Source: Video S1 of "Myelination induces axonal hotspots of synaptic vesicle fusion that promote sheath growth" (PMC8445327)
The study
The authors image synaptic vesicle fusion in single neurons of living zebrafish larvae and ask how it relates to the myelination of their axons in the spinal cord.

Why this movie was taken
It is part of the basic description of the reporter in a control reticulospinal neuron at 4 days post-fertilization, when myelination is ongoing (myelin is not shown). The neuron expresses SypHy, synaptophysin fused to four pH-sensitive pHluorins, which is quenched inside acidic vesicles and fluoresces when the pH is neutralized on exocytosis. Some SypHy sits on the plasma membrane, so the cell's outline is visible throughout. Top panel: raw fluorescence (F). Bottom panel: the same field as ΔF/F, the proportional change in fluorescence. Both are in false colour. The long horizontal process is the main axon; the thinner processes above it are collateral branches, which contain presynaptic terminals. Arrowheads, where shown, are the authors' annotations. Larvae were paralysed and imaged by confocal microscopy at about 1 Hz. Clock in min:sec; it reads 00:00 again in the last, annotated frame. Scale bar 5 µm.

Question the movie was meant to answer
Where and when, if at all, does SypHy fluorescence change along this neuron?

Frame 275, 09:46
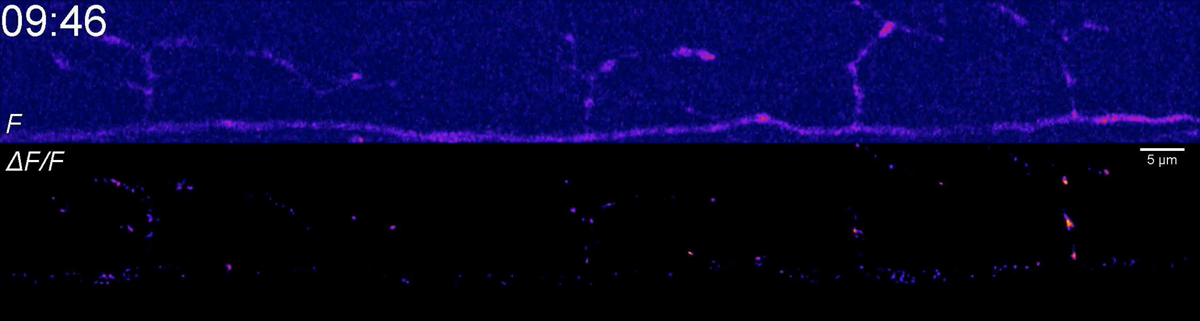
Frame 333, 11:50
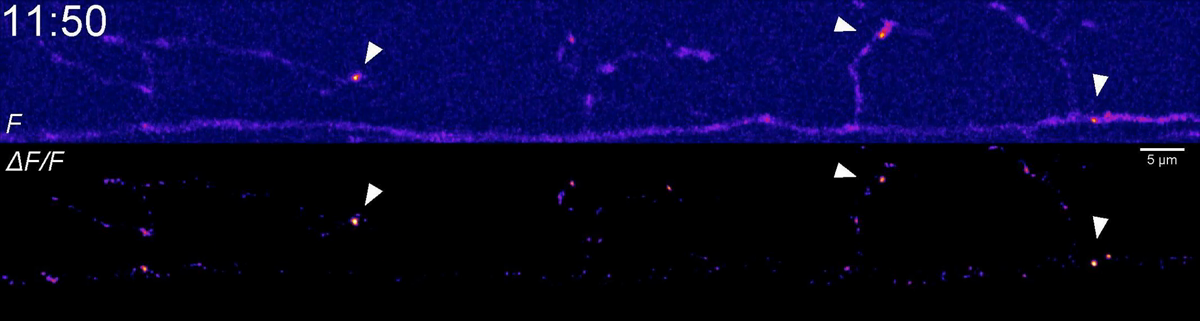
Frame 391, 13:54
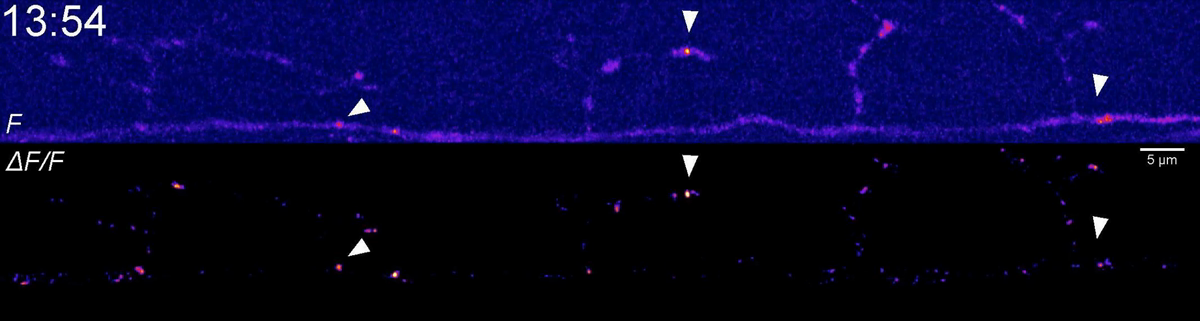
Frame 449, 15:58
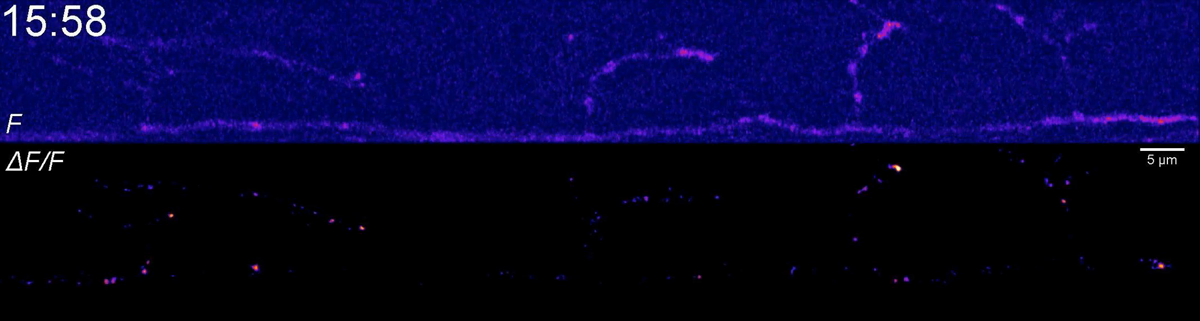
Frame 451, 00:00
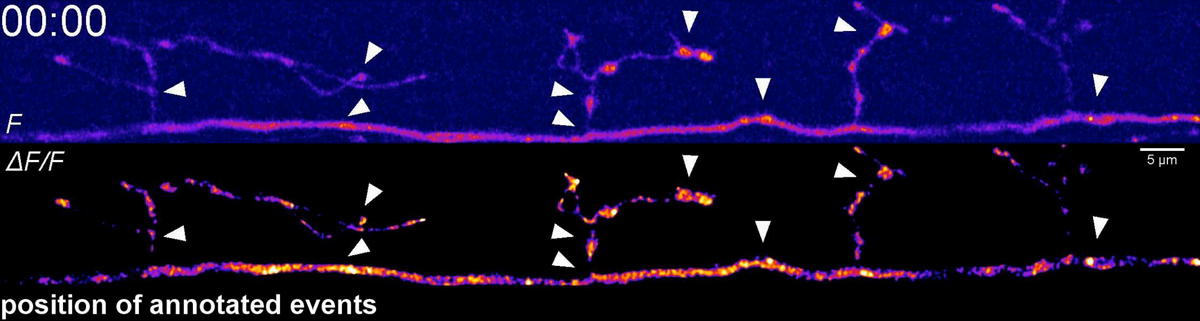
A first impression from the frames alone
Neutral SypHy packets leave a shaft release site, pause, reverse and run up to about 15 µm. Seen: SypHy jumps at 12:11 and holds its place for about 50 s. The site and a neighbouring spot then shift, pause, reverse and split. One spot passes the release site and ends about 15 µm away, at nearly 1 µm/s. Known: surface SypHy should mostly spread and fade, and a retrieved vesicle should reacidify. Inference: retrieved membrane travels along the axon while still neutral, so vesicles may be shared between axonal and collateral release sites before reacidification. If so, loss of signal at a site is not always local reacidification, and decay times partly measure export.

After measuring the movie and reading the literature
Bright release spots can travel along the axon
In one zebrafish nerve fibre, two bright spots of a vesicle-release reporter stay lit while they hop, pause, reverse and run along the fibre; the paper already describes moving spots like these, but here one of the four release events it displays seems to end because the spot moves away.

Two bright spots do travel on the shaft between the first two collaterals, but the first reader joined two histories into one. Whether either spot is retrieved, still-neutral vesicle membrane is untested: no acid pulse, pump block, motor block or second colour exists for this neuron.

Spot A switches on in place at frame 343, rising from baseline to 15-20 sigma. It holds for about 50 s, then hops about 1.4 µm. Light lost at the old position is matched by light gained at the new one. Collaterals shift by only 0.05 px across the hop. A waits about 95 s, leaves leftward, reverses and goes on. A faint second limb may be a split.

Spot B makes the long run, and it was not released at A's site. It is first seen already moving, 5-6 µm to the right. It stops beside A, retreats, pauses, then runs left past A: 13.75 µm in about 21 s. It stops only 7-8.5 µm beyond A. Raw and ΔF/F kymographs agree. Double images in fast frames look like merged exposures.

Motor-driven carriers explain both spots best. Surface diffusion would not stay compact for minutes. A's onset in place favours earlier fusion, but a carrier coming into focus or losing acidity would look the same. Both spots also dim steadily, so movement is not the only way signal is lost.

The source already reports the phenomenon: a minority of events are displaced, appear insensitive to BoNT-B and may be trafficking. Fig S1E counts 37 of 154 control axonal events as displaced, 18 by more than 5 µm, and 5 of 13 with BoNT-B. Fig S1D shows a reversing one, Video S3 marks them, and Methods exclude those beyond 10 µm. My kymographs show moving tracks in Video S3 (1 of 3 other movies opened); the BoNT-B movie was too noisy to serve as a control. Shared mobile packets are known from hippocampal axons.

One modest point is left. By position and time, A is the paper's example axonal event 3. Its trace drops sharply after about 50 s, and the movie shows the spot stepping out of the window, still bright. That is one of four displayed traces. It is not general: of the four arrowed main-axon sites here, only A clearly travels, one creeps 2.3 µm, and two stay in place. It does not undo the paper's counts, and the authors allow limited movement.

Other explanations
1. Precursor or endosomal carriers with a near-neutral lumen that never fused: about 50% for A, about 75% for B. For: the authors' view of displaced events; B is in motion at first sight. Against, for A: abrupt in-place onset, though entry from out of focus or loss of acidity could look the same.
2. Surface patch drifting in the membrane: about 7%. For: some SypHy is on the surface. Against: compact for minutes; B covers 14 µm in 21 s.
3. Separate stationary fusions in sequence: about 3%. Against: continuous tracks; old position darkens as the new one brightens equally. Sampling at about 2 s cannot fully exclude it.
4. Drift, focus or splice artefact: under 2%. Against; the two spots move independently. Focus change of a single spot is not excluded as the cause of onset or dimming.
5. A different process crossing the axon: under 3%. Both spots follow the axon's bend.

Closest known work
Nearest: PMC8445327 (source, opened). Same reporter, neuron and stage; moving SypHy events reported, counted, plotted and filmed. Left over: that 1 displayed event (of 4 traces, of 2 axonal) ends by departure.
PMC2908741 (opened, passages): synaptophysin-Dendra2 and FM-dye packets move as units, are shared among terminals more than 30 µm apart, merge and shed, and some fuse in transit. Differs: rodent hippocampus, no pH reporter.
PMC7578807 (opened, passages): recycling vesicles move both ways on actin, VAMP2 transport packets on microtubules. Differs: cultured rodent neurons, other labels.
PMC6739339 and PMC6598641 (abstracts in search results only): exocytosis at ensheathment sites in zebrafish; SypHy clearance by diffusion at ribbon synapses.

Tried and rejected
Two wrong axon centre lines gave unusable raw-F kymographs; corrected in a check. Peak tracking in a check locked onto the arrowhead graphic; discarded. Some seeded tracks in a check jumped between spots, so only A1, the B pauses and the fixed windows are used. Rejected: drift, B originating from A's site, double spots as evidence of splitting, and departure as a general explanation for event decay (x about 588 and 765 stay put). The BoNT-B kymograph was not usable as a negative control. Searches found no closer match than the source, but title and abstract search cannot exclude one.

